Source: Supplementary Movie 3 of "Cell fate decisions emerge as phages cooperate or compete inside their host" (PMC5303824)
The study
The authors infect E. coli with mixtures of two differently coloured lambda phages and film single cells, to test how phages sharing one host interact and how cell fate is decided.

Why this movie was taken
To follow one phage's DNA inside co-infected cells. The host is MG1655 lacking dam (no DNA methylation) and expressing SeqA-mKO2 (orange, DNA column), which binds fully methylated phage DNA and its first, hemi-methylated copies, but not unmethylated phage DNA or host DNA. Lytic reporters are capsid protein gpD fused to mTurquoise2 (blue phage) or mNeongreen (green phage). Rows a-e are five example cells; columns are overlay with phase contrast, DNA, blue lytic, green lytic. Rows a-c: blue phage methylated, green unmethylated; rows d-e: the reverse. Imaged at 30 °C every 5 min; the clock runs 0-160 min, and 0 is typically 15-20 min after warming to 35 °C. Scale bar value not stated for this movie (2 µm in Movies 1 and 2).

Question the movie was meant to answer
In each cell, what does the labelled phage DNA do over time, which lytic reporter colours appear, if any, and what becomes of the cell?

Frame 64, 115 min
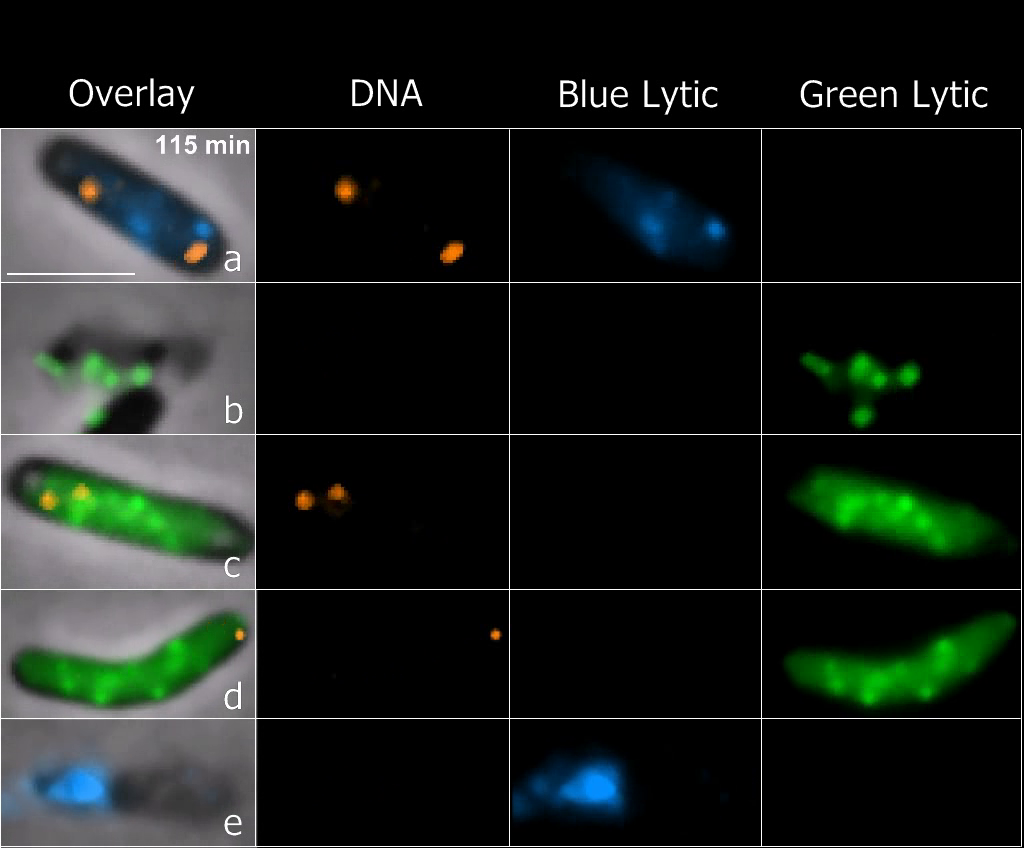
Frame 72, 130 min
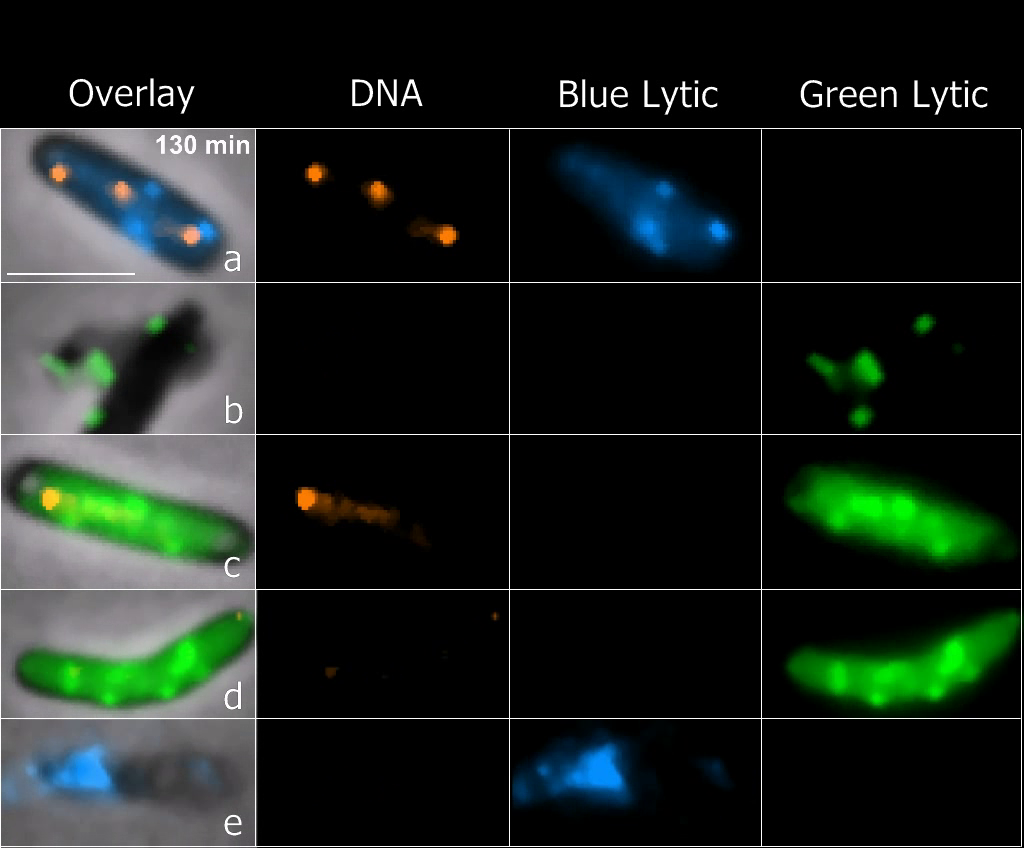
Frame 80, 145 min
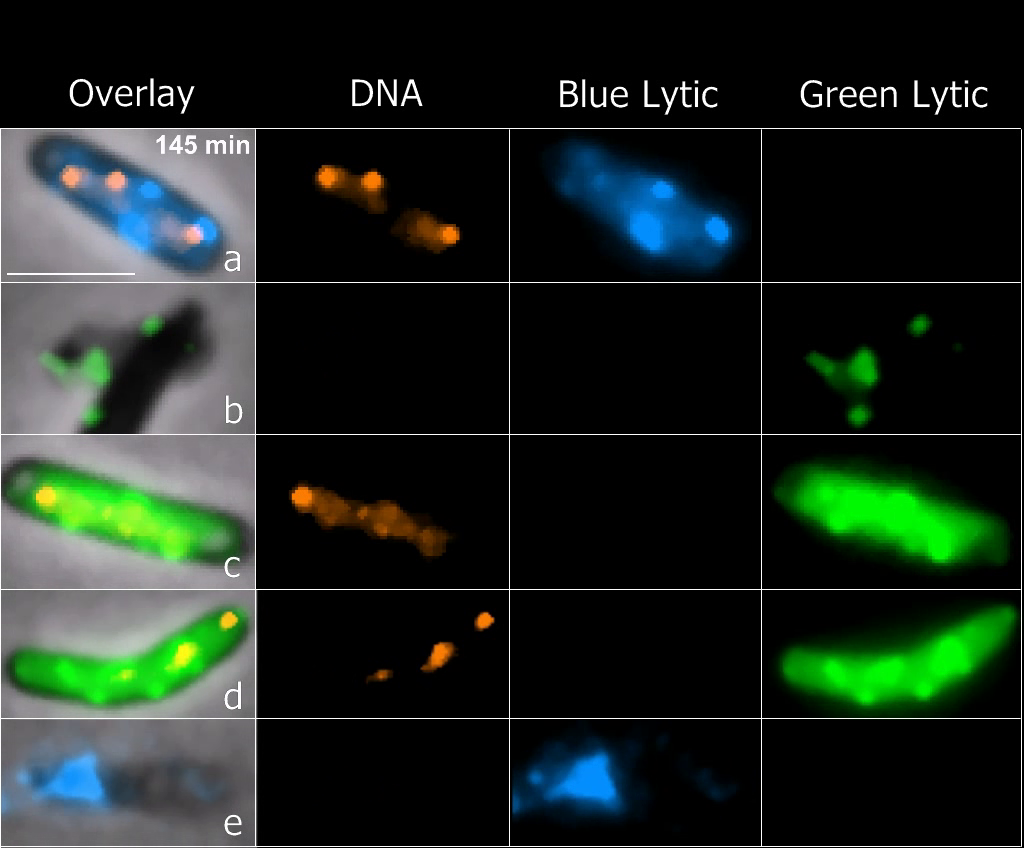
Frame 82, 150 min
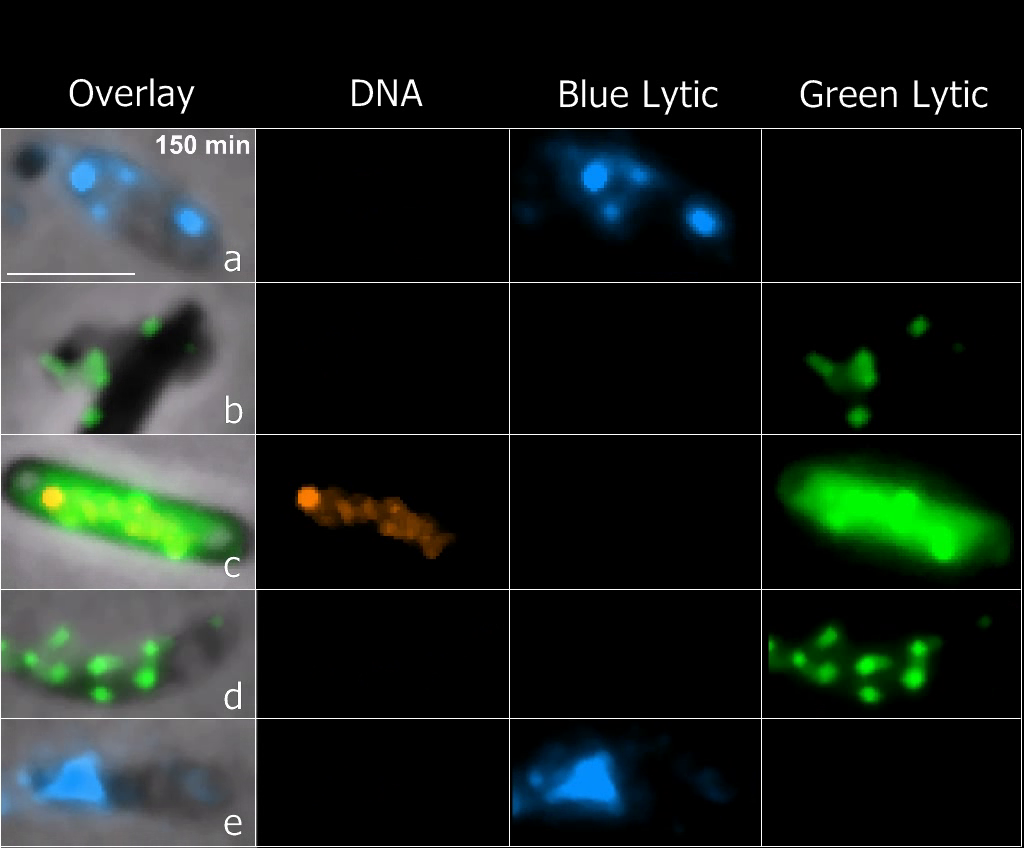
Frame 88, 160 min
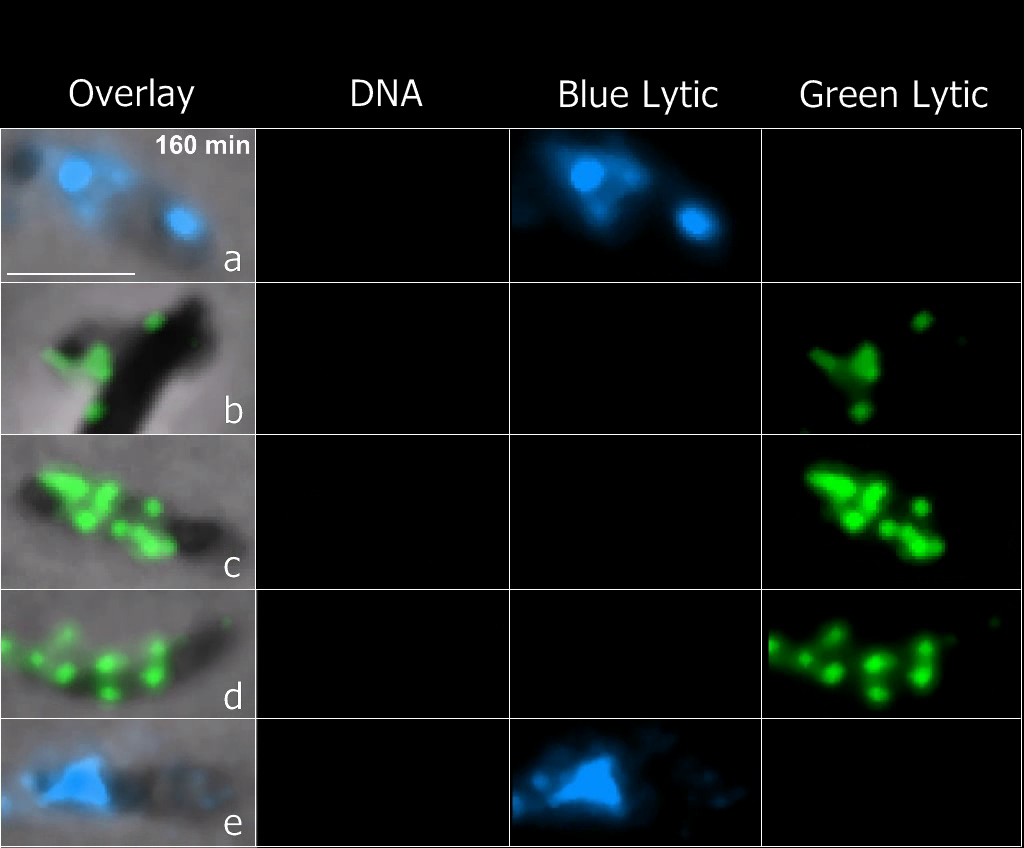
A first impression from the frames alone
Late streak and haze in the mKO2 channel begin at nearly the same clock time in three hosts and spread along the cell interior. Seen: in c a dim patch at 120 min becomes a streak that starts by the polar foci and fills most of the cell body by 155 min; a gains a strand by 125 min; d gains a chain of spots at 135-145 min, several over gpD patches. All of it disappears at lysis. Known: without Dam, labelled strands cannot multiply. Bleed-through fits poorly, because saturated gpD clumps after lysis and equally bright gpD in b give none. Inference: either cI-mKO2 from blue phage, so lysogenic output inside lytic hosts, or SeqA coating abundant unmethylated phage DNA. In d the blue phage is the otherwise unseen partner, so a cI-mKO2 reading would be the only sign that it is there. Similar start times in hosts with different gpD onsets (60 and 75 min) hint at a shared clock, such as fluorophore maturation, rather than a stage of capsid production.

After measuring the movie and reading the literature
Late orange haze may report dormancy, not DNA
In three of five virus-infected bacteria, the orange channel meant to mark viral DNA gains a spreading glow before the cell bursts; in one cell the likeliest source is an orange dormancy reporter carried by one virus, and in the other two the source cannot be settled from the films.

Lambda-infected reporter cells should show orange only where SeqA-mKO2 sits on methylated phage DNA. The late haze is nevertheless there, in 3 of 5 cells and in all 3 still intact after 115 min. Orange area reaches 3863 pixels in a, 5870 in c and 1561 in d, and is gone at lysis. It starts at about 125, 115-120 and 130-135 min: a streak in c, joined blobs in a, patches in d. Cells b and e lysed at 95 and 105 min and test nothing.

The decisive test, the same infection without one of the two mKO2 sources, is in no movie, so the cause is inferred.

Three sources can feed the channel. The first is the blue phage's lysogenic reporter, cI-mKO2, with the same fluorophore, an overlap the paper states and labels in Movie 5. In Movie 4b, an ordinary host without SeqA-mKO2, yellow begins as patches, becomes a beaded streak, nearly fills the cell and vanishes at lysis. Cell a resembles it, so beading is no evidence of DNA binding. Cells a, c and d lyse at 150-160 min, near the published 147-151 for mixed voting.

Several results cut against this. Mixed voting is 14% of lytic cells in the paper (67/481), too few to expect in 3 of 5. Movie 4b itself lysed at about 122 min, and its yellow started earlier. Movie 4a's yellow correlates positively with capsid signal, so avoidance is no signature.

The second source is SeqA-mKO2. The host's nucleoid-like background, clipped to black here, is visible in Supp. Fig. 8a-c; a rise past the clip level would look like onset. Nothing here excludes it.

The third is green crosstalk, about 6%, uncorrected in displayed images. Cell a has no green. At equal unsaturated green, b reads 0 and c 13-28, but d's haze lies almost entirely over near-saturated green. Movie 4c shows no yellow under saturated green, though at half the yellow exposure.

Commitment: cI-mKO2 is the main source in a (about 60%), leads in c (about 45%) and is not favoured in d (about 25%). A shared clock is not supported.

The paper reports mixed voting but not this haze; Fig. 5d and Supp. Fig. 8d skip its interval for c and d. Nearest other work is PMC5300877, on integration before lysis. What remains new is cell c: the 'dominated' phage may be voting rather than silent. That is one cell and untested. The safe conclusion is that late diffuse orange in this movie should not be read as phage DNA without a control.

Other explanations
1. SeqA-mKO2 background or redistribution rising past the clip level: about 35% in a, 30% in c, 30% in d. For: reporter cells have a nucleoid-like orange background in Supp. Fig. 8a-c at softer contrast, and Supp. Fig. 8c shows faint interior orange in a blue-lytic cell at 120 min with no labelled phage DNA; a general cause would fit 3 of 3 late cells. Against: peak sums exceed any earlier sum 2.2-7 fold while foci persist, although SeqA below the clip level is unmeasured; Supp. Fig. 8a lytic cells infected with unmethylated phage show no foci, but only to 95 min. Coating of unmethylated phage DNA is untested.
2. Green-to-yellow crosstalk as main source: 0 in a (no green), about 25% in c, 45% in d. For: about 6% crosstalk by the authors' measure, displayed images uncorrected; yellow exposure 200 ms here against 100 ms in ordinary movies; c and d haze lies over bright green, and in d nearly all of it where green is near saturation. Against: at equal unsaturated green b reads 0 and c 13-28; Movie 4c saturated green gives 0.0-0.1 in yellow, though at the shorter exposure and without a SeqA pedestal; saturated lysed clumps read 0, though the pedestal is lost at lysis. Display saturation prevents a decisive test.
3. Shared maturation clock: not supported as stated. Onsets here 115-135 min; elsewhere about 82-87 (4b), 107 (4a), 57-72 (5b), 147-162 (5a). The authors quote a 72 min half-time for mKO2 at 37 C, so slow maturation may delay the signal.
4. Display, focus or splice artefact: under 5%; the haze grows over several independent time points. Clipping does shape its apparent onset and beading.

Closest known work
PMC5303824 (source, opened): nearest. Same mixed voting, same shared fluorophore, same patchy yellow in lytic cells. Left as new: the haze in Movie 3 itself, and, if it is cI-mKO2, cell c, whose green-only lysis with the blue phage's yellow does not fit the paper's stated mixed-vote classes.
PMC5300877 (opened, passages): nearest other paper. dam- SeqA-YFP cells with 'lyso-lysis', labelled phage DNA colocalising with attB before lysis. Same idea of lysogenic acts in lytic cells; readout is integration, and no late haze appears in the passages read.
PMC7393140 (opened, passages): same group; seqA-mKO2 dam- host, and D-mNeongreen/cI-mKO2 phage. Diffuse SeqA in uninfected cells, separate phage compartments; no late haze in the passages read.
PMC4204900 (search abstract only, not opened): SeqA-YFP relocalisation in the normal cell cycle; a different situation.

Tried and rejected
Bleed-through as sole cause: rejected in a, unlikely in c, still open in d. Beaded shape as proof of DNA binding: rejected, because Movie 4b has it without SeqA-mKO2. Avoidance of gpD as a mark of cI-mKO2: rejected, because Movie 4a correlates positively. Late lysis as independent support: downgraded, because Movie 4b lysed at about 122 min and early-lysing cells cannot show late haze. Shared clock: rejected as stated. Checks failed and were rerun; the last block of a check ran out of memory, but the same Movie 3 shape measures are in a check. Searches for SeqA coating unmethylated DNA or for late haze found nothing direct.

